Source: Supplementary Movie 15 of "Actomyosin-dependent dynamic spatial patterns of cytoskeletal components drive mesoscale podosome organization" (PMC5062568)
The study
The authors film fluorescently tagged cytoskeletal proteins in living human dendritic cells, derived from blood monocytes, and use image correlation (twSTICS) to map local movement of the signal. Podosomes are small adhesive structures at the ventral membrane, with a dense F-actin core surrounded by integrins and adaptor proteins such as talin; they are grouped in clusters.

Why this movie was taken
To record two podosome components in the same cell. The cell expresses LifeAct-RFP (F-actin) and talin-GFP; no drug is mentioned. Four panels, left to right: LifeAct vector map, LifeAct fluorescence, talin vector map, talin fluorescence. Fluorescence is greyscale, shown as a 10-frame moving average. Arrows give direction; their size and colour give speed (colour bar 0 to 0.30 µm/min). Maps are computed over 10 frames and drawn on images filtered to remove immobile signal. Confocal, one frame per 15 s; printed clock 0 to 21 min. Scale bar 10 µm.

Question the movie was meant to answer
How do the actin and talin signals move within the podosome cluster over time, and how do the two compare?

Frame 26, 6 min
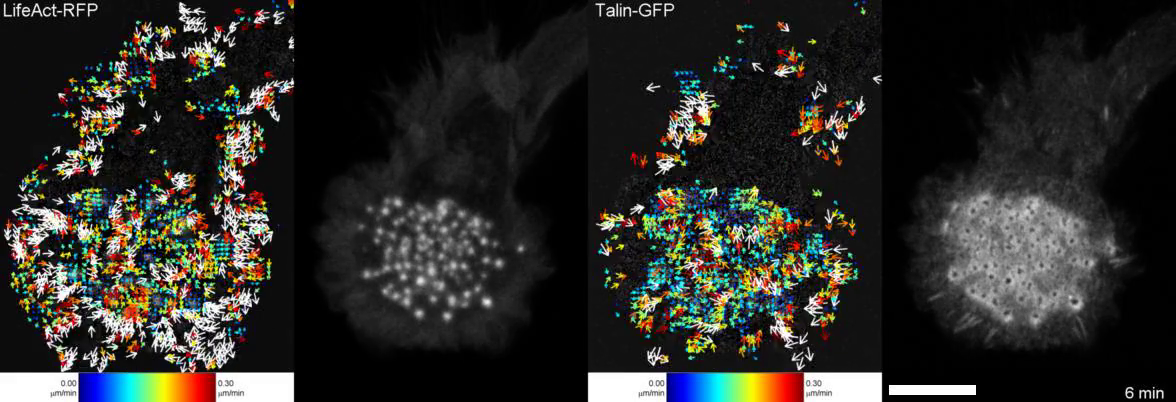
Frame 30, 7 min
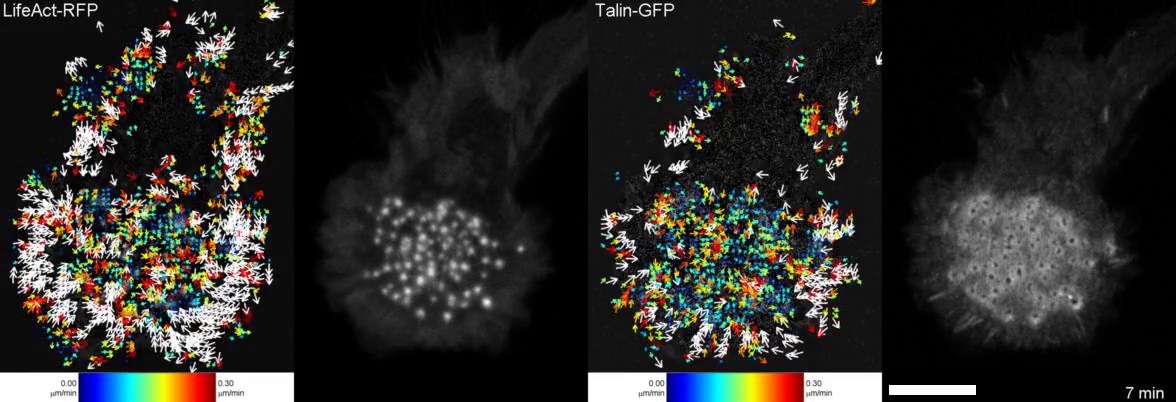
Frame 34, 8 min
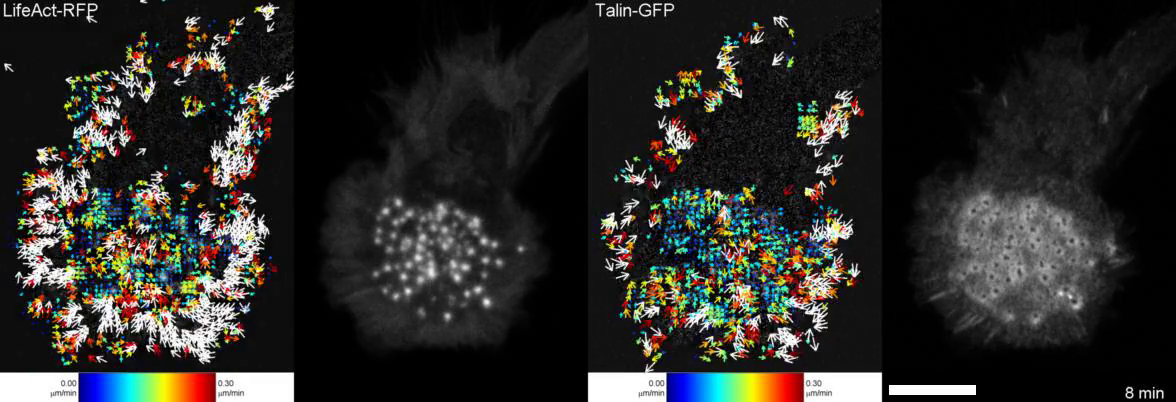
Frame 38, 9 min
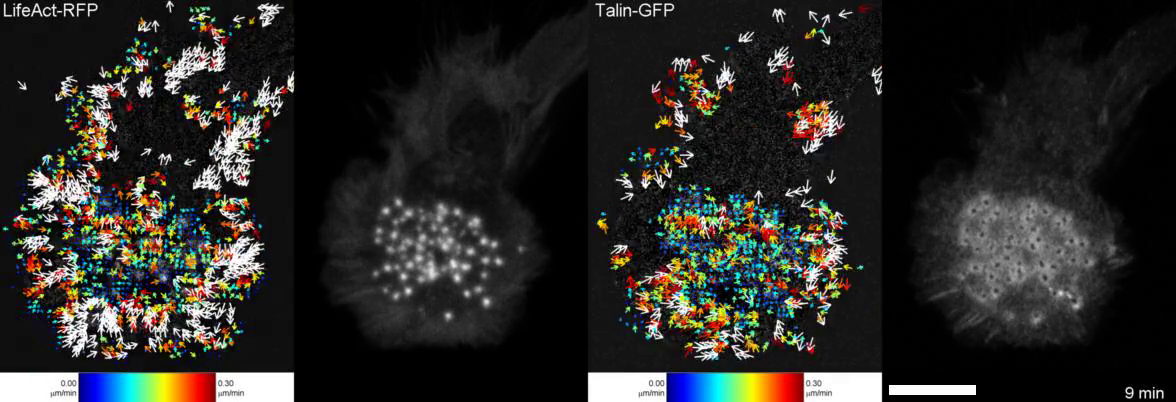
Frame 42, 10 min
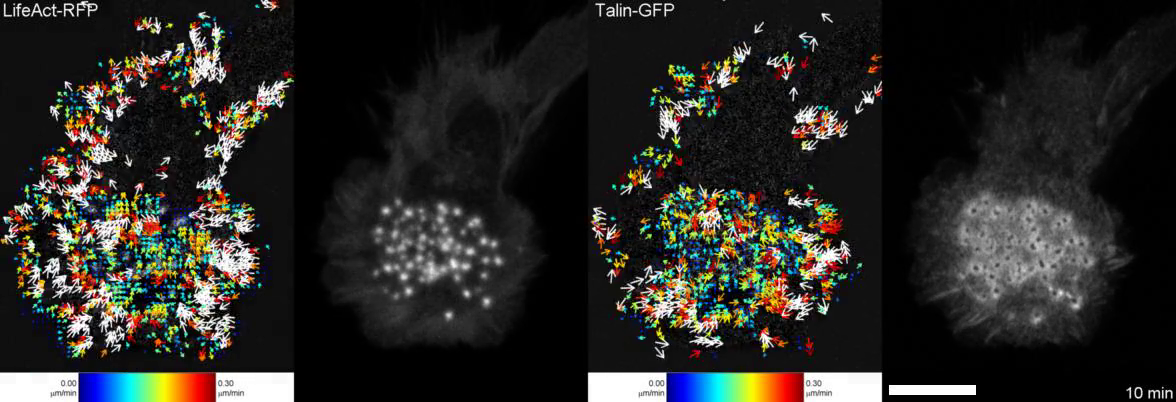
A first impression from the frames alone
Sectors with the strongest inward actin flow often lose podosomes, and the far side refills when its flow thins. Frames show: dense far-side flow at about 7-9 min accompanies the opening of the far-side gap. That flow becomes patchy and thins by 13 min, while new cores fill the gap at 11-15 min. It thickens again at 16-18 min and the far-side cores fade at 17-20 min. Dense flow on one flank at 12-16 min comes before that flank's last isolated cores vanish by 17 min. The notes treat flow and loss mostly as separate events. Inference: rim flow may strip or mechanically overload edge podosomes, or both may follow one local contractility signal. Caveats: strong far-side flow at 2-3 min caused no comparable loss there, and removing bright stationary cores can itself raise the measured velocity.

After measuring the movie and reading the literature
Local edge flow does not predict podosome loss
In one dendritic cell a gap in the podosome cluster opened as nearby edge actin flow peaked and refilled after it fell, but across this cell's individual podosome losses, and in five other filmed cells (one of them myosin-inhibited), stronger flow in that same sector was not shown to come before loss.

The tests this claim needs are a local change in rim flow and a second dissolving cluster. Neither could be run with the movies opened, so cause is untested.

The first reader saw podosomes disappear where inward rim flow was strongest and return when it thinned. One episode, in one cell, is real. On the far side, fast-arrow coverage of a margin that never held cores rises to 0.45 at frame 34 and drops to 0.10 at frame 49. Core signal behind it halves at frame 32, bottoms at frame 37 and recovers fully by frame 67, with talin following. Refilling continues after flow has risen again to about 0.3.

The rule does not hold at the level of single podosomes. In 47 losses, flow is slightly raised 1-4 minutes earlier, in 26 of 47 cases, but no more in the podosome's own sector than in others (rotation P 0.69), and nothing remains once the slow change shared by the whole rim is removed. By sector, mean flow does not predict retained core signal (Spearman 0.14), and the strongest-flow flank is second best of eight. Six of 13 flow bursts are followed by marked loss, the base rate. The cluster shrinks from 86 detected cores to 26 anyway.

Several results point the other way. Summed core signal gives a lagged r of about -0.2 to -0.37 in this cell, P 0.005-0.11. High-flow epochs show somewhat more loss than low-flow ones. Two early far-side bursts were followed by losses of 39% and 63%, contrary to the reader's caveat. Edge podosomes are lost more often than inner ones, 15 of 29 against 30 of 109; I had first claimed the reverse from two long-lived examples. Yet edge losses show no clear flow excess, so stripping by the rim is unsupported, not excluded.

None of five other cells in four movies shows a significant sector relation, over 563 core losses. In Movie 18 before drug, whole-rim flow is raised before losses and before births alike. These clusters are mostly stable, so a link confined to dissolving clusters remains possible; I give it 10%.

The paper uses this cell for actin-talin directional correlation (Fig. 6d-f), treats edge flow as ordinary retrograde flow, and relates neither to sector loss in what I read. Dissolution under strong myosin IIA contraction is already known. What is left is a negative result: one well-timed episode, no demonstrated local rule.

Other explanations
(1) Shared contractility signal raising flow and dissolving cores, about 16%. FOR: sector lagged r; cores and talin leave the gap together; strong myosin IIA contraction is known to dissolve podosomes (reviewer reply). AGAINST: core-level signal is not sector-specific; not seen in 5 cells; no myosin channel. A whole-cell version fits the raw 47-loss result, but Movie 18 shows the same before births.
(2) Rim flow mechanically strips edge podosomes, about 5%. FOR: edge cores are lost more (15/29 vs 30/109); episode timing. AGAINST: edge losses show no flow excess (19 losses, 9 above mean, P 0.08; inner losses show more, 15/23, P 0.002, a check, both before common-course removal); 2 long-lived edge cores; gap opens inside one of them. Not excluded.
(3) Core removal raises measured speed, about 4%. FOR: 2.24 um ROI and immobile filtering. AGAINST: r survives moving the margin about 0.7 um further out.
(4) Edge retraction or focus shift, about 3%. Sectors shrink on several sides at f25-45; focus not testable in this file.

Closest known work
PMC5062568 (opened): same movie; retrograde edge flow, opposite-side formation and dissolution, and a reviewer reply that enhanced myosin IIA contraction dissolves podosomes; it does not link sector flow with turnover.
PMC5802837 (opened passages), nearest outside paper: macrophages, supervillin-driven myosin IIA hyperactivation linked to podosome dissolution and zones of contractility. Same: local contractility and loss. Differs: no rim-flow measurement in passages read.
PMC10202956 (opened passages): model of podosome waves; passages found have nothing on rim flow.
PMC5550915, PMC2535565 (abstract openings only): retrograde flow in osteoclast fusion structures; flow and focal adhesions.
Left as new: only a negative result, one cell plus five comparisons.

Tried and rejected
My first draft said cores facing the flow last longest; checks contradict this and it is withdrawn, as is the claim that stripping is contradicted. A check alone (42 losses, P 0.002) looked positive; removing the common time course and rotating sectors removed it. Also tried: own STICS (overestimates simulated drift 0.77 vs 0.60 px/frame, keeps 45% of vectors; Spearman 0.42 with white arrows); 20-40 degree sectors, phases, margins, leave-one-out. First 12-sector run (P 0.02) included blanked upper sectors; re-run in a check. Injected coupling was recovered (r -0.46 to -0.90), which checks the statistic, not the image pipeline. No real positive case of coupling was available. Arrow direction not decoded; white saturates above 0.30; Movies 6 and 20 use a 0.50 scale (red plus white). Ten-frame averaging blurs lags under 2.5 min. Movie 18 drug label starts at f92; its caption says 50 frames.

